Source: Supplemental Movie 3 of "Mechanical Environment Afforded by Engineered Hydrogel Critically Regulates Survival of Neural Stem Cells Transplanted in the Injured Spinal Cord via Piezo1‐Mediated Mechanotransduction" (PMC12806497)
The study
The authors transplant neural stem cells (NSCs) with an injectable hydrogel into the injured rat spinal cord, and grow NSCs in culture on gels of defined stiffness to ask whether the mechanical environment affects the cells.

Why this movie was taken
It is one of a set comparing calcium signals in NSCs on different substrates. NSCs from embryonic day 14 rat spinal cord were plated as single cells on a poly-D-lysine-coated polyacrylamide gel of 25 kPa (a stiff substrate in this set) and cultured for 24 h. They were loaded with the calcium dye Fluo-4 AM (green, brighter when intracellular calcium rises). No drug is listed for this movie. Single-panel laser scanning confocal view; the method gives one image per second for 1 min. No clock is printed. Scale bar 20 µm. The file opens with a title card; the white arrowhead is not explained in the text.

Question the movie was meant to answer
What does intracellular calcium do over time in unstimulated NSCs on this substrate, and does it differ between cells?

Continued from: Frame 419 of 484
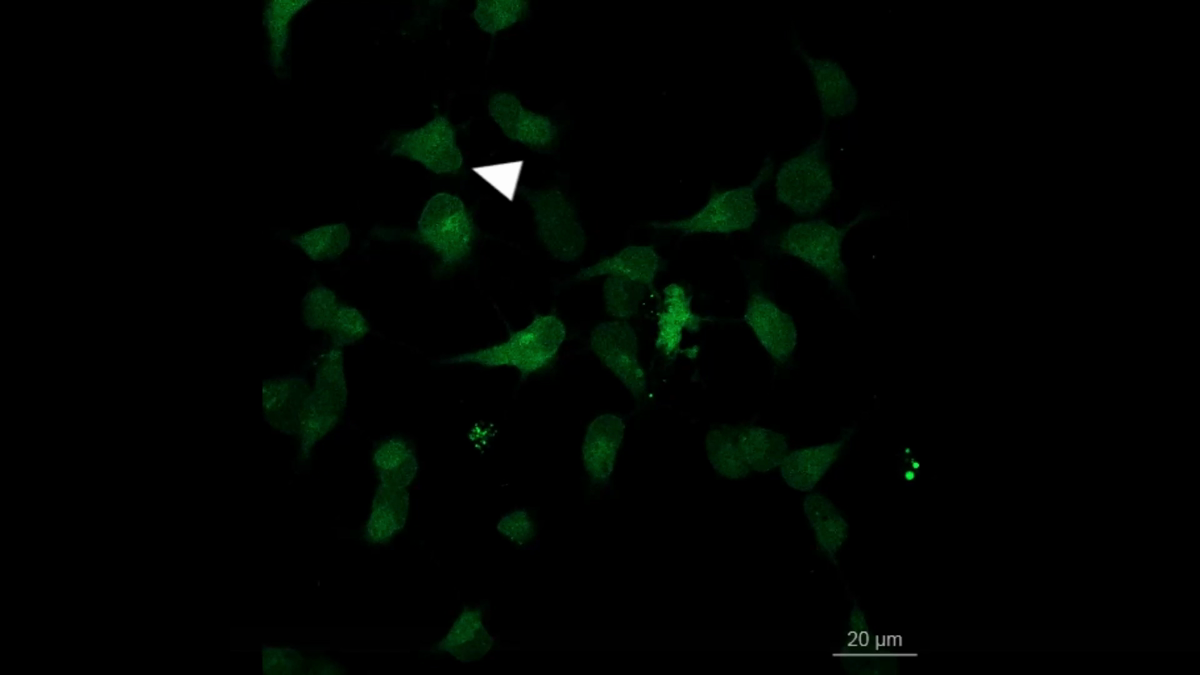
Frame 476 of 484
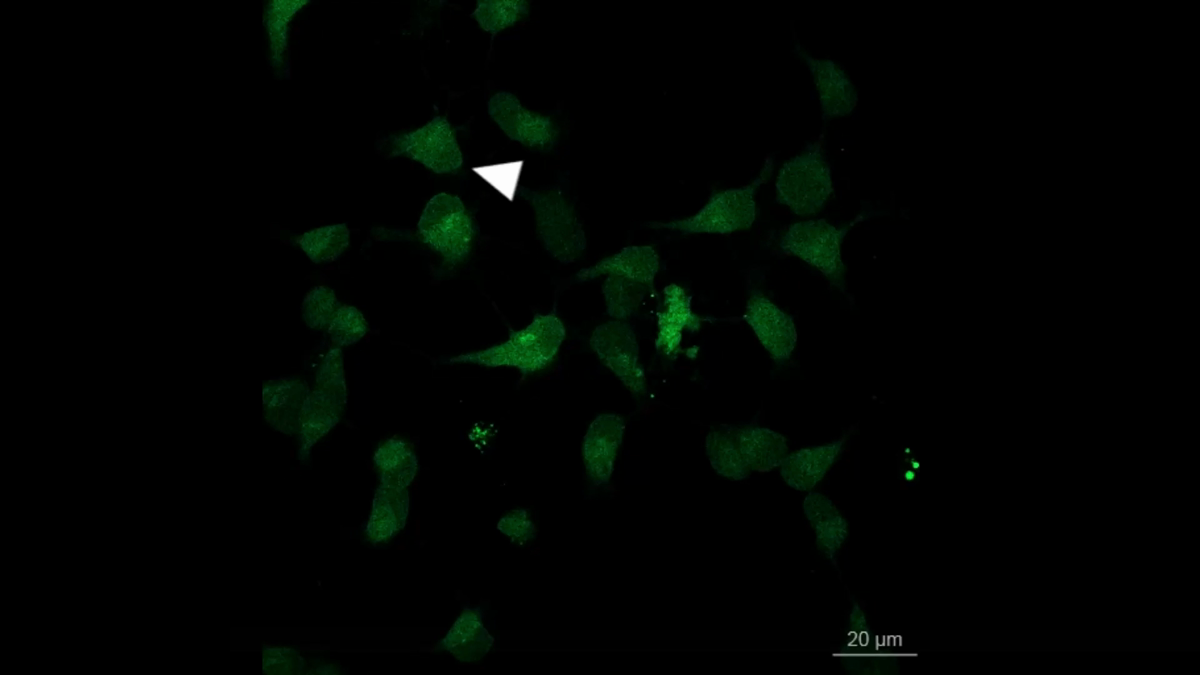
The neural stem cells on the soft gel stay at rest: neither the marked cell nor any neighbour shows a lasting Fluo-4 rise or fall over the last nine or ten images, about ten seconds if these are consecutive and under half a minute if a full minute was thinned. The marked cell remains level with its surroundings after its earlier decline, which supports a completed recovery, though a slow repeat could be missed. A flat signal at rest is probably an active balance, with pumps removing calcium as fast as it leaks in from outside and from the endoplasmic reticulum. The lack of a general decline also argues against appreciable bleaching.

With the recording nearly over, only one cell among roughly thirty has shown a clear change, a decline, and none has visibly risen, whereas at least seven cells on the stiff gel rose. That fits fewer channel openings under low traction, but so short a record would miss infrequent events. With one field per gel and no channel blocker, neither stiffness as the cause nor Piezo1 as the route is established.

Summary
Neural stem cells keep cytosolic calcium low by pumping it out and into stores; when channels open briefly, Fluo-4 brightens until the pumps restore the baseline. On 25 kPa (frames 114–243) about 22 different images are shown, so the stretch lasts 22 seconds if they are consecutive one-second images and up to a minute if some were left out. At least seven of roughly forty cells rose, by about a fifth to threefold. A small central cell fired first and then again; the stellate and spindle-shaped cells rose early; three separated cells jumped together at frame 136. The strongest fell by half in about four to seven images. The triangular cell and several unmarked ones only declined, so they were probably already recovering, while a cell at the field edge gained signal late. Fine processes fade and some dim cells creep upward, so focus drift may have contributed to slow changes.

The file then shows 0.25 kPa (seen from frame 356). One marked cell fell by about a third in four images, levelled off by frame 419 and stayed there at 476; the others held steady. No rise was seen. The calcium source was not tested in this movie, so Piezo1 remains a guess.

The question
Largely answered for this field. On 25 kPa, unstimulated cells do show spontaneous calcium transients, and they clearly differ: some rise once, a couple twice, some only recover, and others, such as the bright unmarked round cell, hold nearly steady. Opposite changes in one field argue against bleaching as the cause. The movie does not settle frequency or absolute duration, because the record is short and its time step uncertain, nor true resting calcium, because Fluo-4 is not ratiometric. The 0.25 kPa part has far fewer changing cells: about 4% of cell area changes by more than half, against 34% on 25 kPa. The vehicle-treated fields of companion Movie 4 differ the same way, about 1% against 41%, which strengthens a stiffness effect but not its mechanism. In companion Movie 5, several cells on a similarly soft gel brighten after the Piezo1 activator Yoda-1. That suggests they have a route that could serve, not that it drives these transients.

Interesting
1. Touching cells on stiff gel do not share transients, yet three cells 40–80 µm apart jump in the same image. Gap-junction coupling may be weak, and a diffusible signal such as ATP, or chance, could explain the coincidence. Moderately sure of both observations, unsure of the cause. Test with faster imaging over many minutes, apyrase, carbenoxolone and uncaging IP3 in one cell.

2. Cells on stiff gel look larger than on soft gel, about 15 against 12 µm across, and Movie 4 shows the same. Crowding is less likely to be the explanation: its stiff vehicle field is as open as the soft field here, yet several cells are active. Larger spread area could raise traction and Piezo1 flickers, as on micropatterns (PMC6685976). Fairly sure of the size difference, though dim edges may be missed. Test with micropatterned cell areas on both gels and Piezo1 knockdown.

3. On stiff gel, bright cells show small dark spots that exclude the dye. In the upper central responder they stand out at the peak and fade as calcium returns to its starting level, so sustained high calcium is not needed. They are probably organelles made visible by bright cytosol; vacuoles from stress are possible. Moderate confidence. Test with a ratiometric dye, annexin V and organelle markers.

